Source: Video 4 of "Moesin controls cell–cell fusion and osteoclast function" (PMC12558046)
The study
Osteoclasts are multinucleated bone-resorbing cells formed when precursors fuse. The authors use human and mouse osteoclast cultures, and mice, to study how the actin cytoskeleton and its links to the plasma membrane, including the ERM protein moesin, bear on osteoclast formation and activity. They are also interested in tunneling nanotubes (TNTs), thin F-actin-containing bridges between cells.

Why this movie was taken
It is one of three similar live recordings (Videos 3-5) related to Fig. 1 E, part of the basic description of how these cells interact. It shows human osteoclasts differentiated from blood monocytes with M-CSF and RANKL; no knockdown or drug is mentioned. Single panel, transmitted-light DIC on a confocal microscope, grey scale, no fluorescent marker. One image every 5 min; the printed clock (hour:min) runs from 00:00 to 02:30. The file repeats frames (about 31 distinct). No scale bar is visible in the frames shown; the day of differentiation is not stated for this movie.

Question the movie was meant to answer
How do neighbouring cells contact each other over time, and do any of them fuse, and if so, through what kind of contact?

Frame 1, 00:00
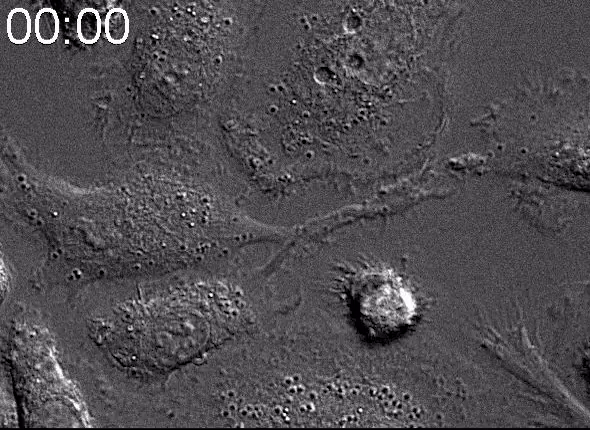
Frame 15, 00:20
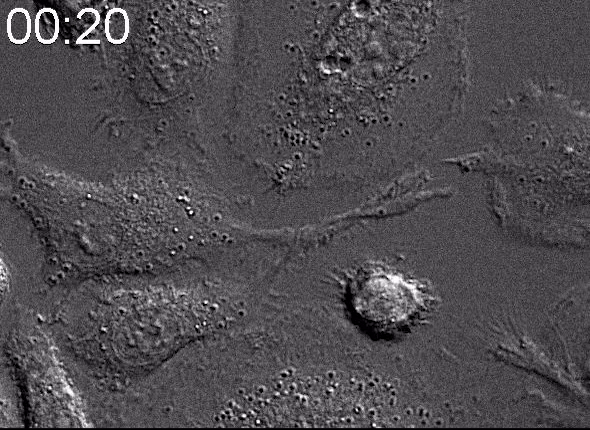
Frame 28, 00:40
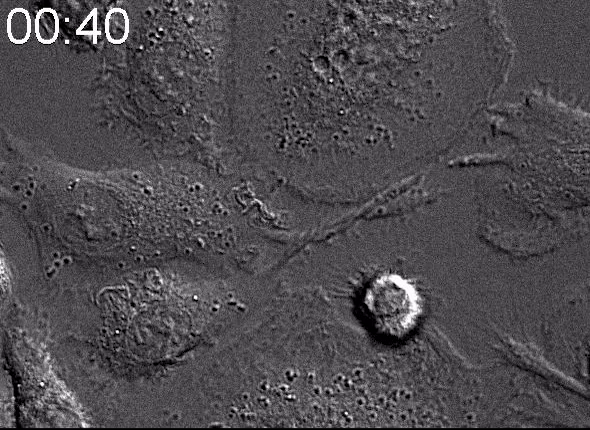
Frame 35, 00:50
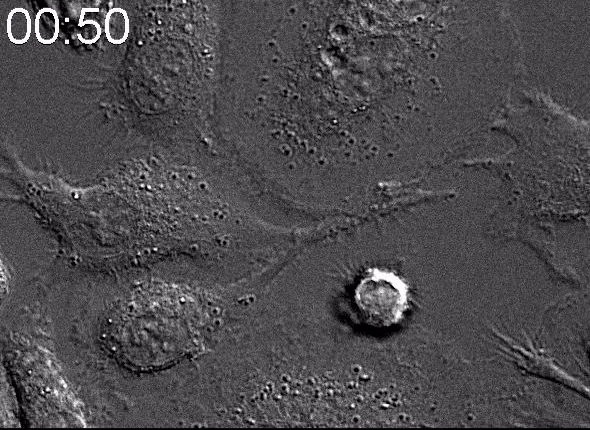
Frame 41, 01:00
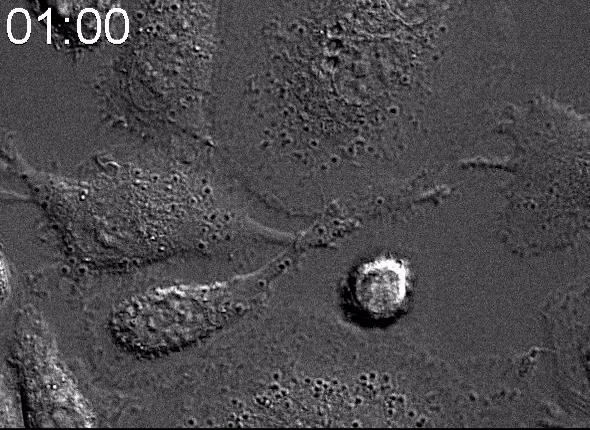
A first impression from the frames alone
The upper cell loses its large vacuoles and disperses its granules before it fuses. Seen: several large ring-like vacuoles and a dense granule cluster mark the upper cell's centre early on. The big vacuoles become hard to find by about 01:15-01:25, granules spread into the thin lamella, and a nucleus becomes clear. The bottom cell keeps its granule and vacuole band throughout. The notes describe the spreading but not this change. Inference: vacuoles may collapse or be exocytosed, supplying membrane for spreading, and outward movement of lysosome-like granules may prepare the surface for fusion. Flattening or a focus change could also make vacuoles less visible.

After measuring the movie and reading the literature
Bubbles in one cell shrink before it fuses
Three bubble-like compartments in one human bone-eating cell slowly shrink before it merges with a neighbour, but in each of two sister movies a cell merges with its bubbles intact, so the shrinkage is not needed for fusion and is probably ordinary housekeeping.

The proposed link to fusion failed its test, so that comes first. Of three vacuolated cells seen to fuse, one in each of Videos 3, 4 and 5, only the Video 4 cell lost its vacuoles beforehand. In Video 5 the vacuolated partner keeps them for over an hour after fusion, while a neighbour that has not fused enlarges one to about twice its radius. In Video 3 the cell with the long protrusion gains vacuoles before fusing and keeps some afterwards. The Video 5 field is the one printed as Fig. 1 E, where retained vacuoles can be seen. Vacuole loss is therefore not required for fusion.

The observation itself is half right. The upper cell, already with at least two nuclei, starts with three large round vacuoles. They gather beside a nucleus and shrink. Discs of at least 7 px radius are found in 13 of 13 images up to 01:00, 3 of 7 up to 01:35, and 0 of 11 afterwards, against 1 in 124 in comparison areas. Nuclei and small granules nearby remain crisp, so focus alone is an unlikely cause, although texture does dip midway and no z-stack exists. Smaller late fits are not above chance, so the final size is uncertain, and one vacuole drifts to the cropped edge and may not be the one that returns.

Granules do not measurably disperse before fusion. Median distance shows a weak, non-significant rise (rho 0.35, p 0.14), while the outer limit and texture profile are flat; spreading comes from about 01:50, as partner cytoplasm enters. Nucleoli were visible early. The bottom cell has no large vacuoles and is not a control.

The likeliest cause is routine endocytic maturation. Macrophage macropinosomes shrink by losing ions and water, then crenate and tubulate. The published shrinkage takes about ten minutes, against some 95 here, and the vacuoles' identity is inferred, not tested. By a rough membrane budget they could supply only a few per cent of the new lamella.

The text, Figs. 1, 2 and S4, and the review history do not discuss this. Literature searches found no report of vacuole loss as a step to osteoclast fusion. What is left as new is one slow, unlabelled case in one cell. Interest is low.

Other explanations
(a) Vacuoles supply membrane or prepare fusion (first reader): about 5%. For: shrinkage coincides with spreading and ends as fusion starts, in 1 of 3 movies. Against: 2 of 3 movies; gradual loss is unlike abrupt exocytosis, though 5-min sampling could miss small events. By rough estimate from a check (edges read by eye, cell cropped), three spheres shrinking from r 9 to 5.5 px free about 1,900 px2 against about 19,000 px2 of new lamella per face, some 5% for two faces; inference only.
(b) Focus or flattening hides vacuoles: about 12% as whole cause. For: texture dip, sharper nuclear rim later, no z-stack. Against: vacuoles still fitted at 00:45-01:00 during the dip, radius falls gradually, neighbouring detail sharp.
(c) Vacuoles left the field at the cropped top edge: about 4%. Against: at least two remain at the same site until 01:20-01:35. For: one does reach the edge at 00:10-00:25.
(d) Vacuoles merge or break up among themselves: about 9% as the main process. For: touching pairs, irregular remnant and more small fits at 01:15-01:30 (2-3 per image). Against: no enlarged product, and the small fits are close to granule size.

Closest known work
Nearest opened: PMC9203271. Mouse macrophage macropinosomes shrink osmotically to about 20% volume between 5 and 15 min after M-CSF, needing a chloride channel. Same: gradual shrinkage of large vacuoles in the same lineage with M-CSF. Differs: labelled macropinosomes, much faster, not osteoclasts, no fusion. Left as new: only that one unlabelled vacuole cluster in one human osteoclast shrank slowly before that cell fused.
PMC9630563 (opened): review of macropinosome shrinkage, crenation and tubulation; the searched passages contained no osteoclast case.
PMC6221100 (opened): human osteoclast fusion time-lapse; no match for vacuole, granule, vesicle, spreading or lysosome.
PMC11094054, PMC5928161, PMC10135754 (abstract openings only): outward lysosome traffic in osteoclasts serves resorption; RUFY4 loss did not affect differentiation.
Searches for vacuole loss or lysosome dispersal before osteoclast fusion found no such report; this covers open PubMed Central only.

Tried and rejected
Relief maximum alone: too noisy to time the loss. Template fits at r 5-6 px: not above chance late in the movie, so the claim rests on r >= 7 px. The template also picks nucleoli with opposite sign, excluded in a check. Granule dispersal: two detector thresholds and a texture profile, no significant pre-fusion trend. Positive control for size: Video 5's growing vacuole reads r 8-9 up to 19 px, though in some images it was missed in the printed top hits. Bottom cell rejected as control. Video 6 (hourly, low magnification mouse cells) not opened, because single vacuoles could not be followed.

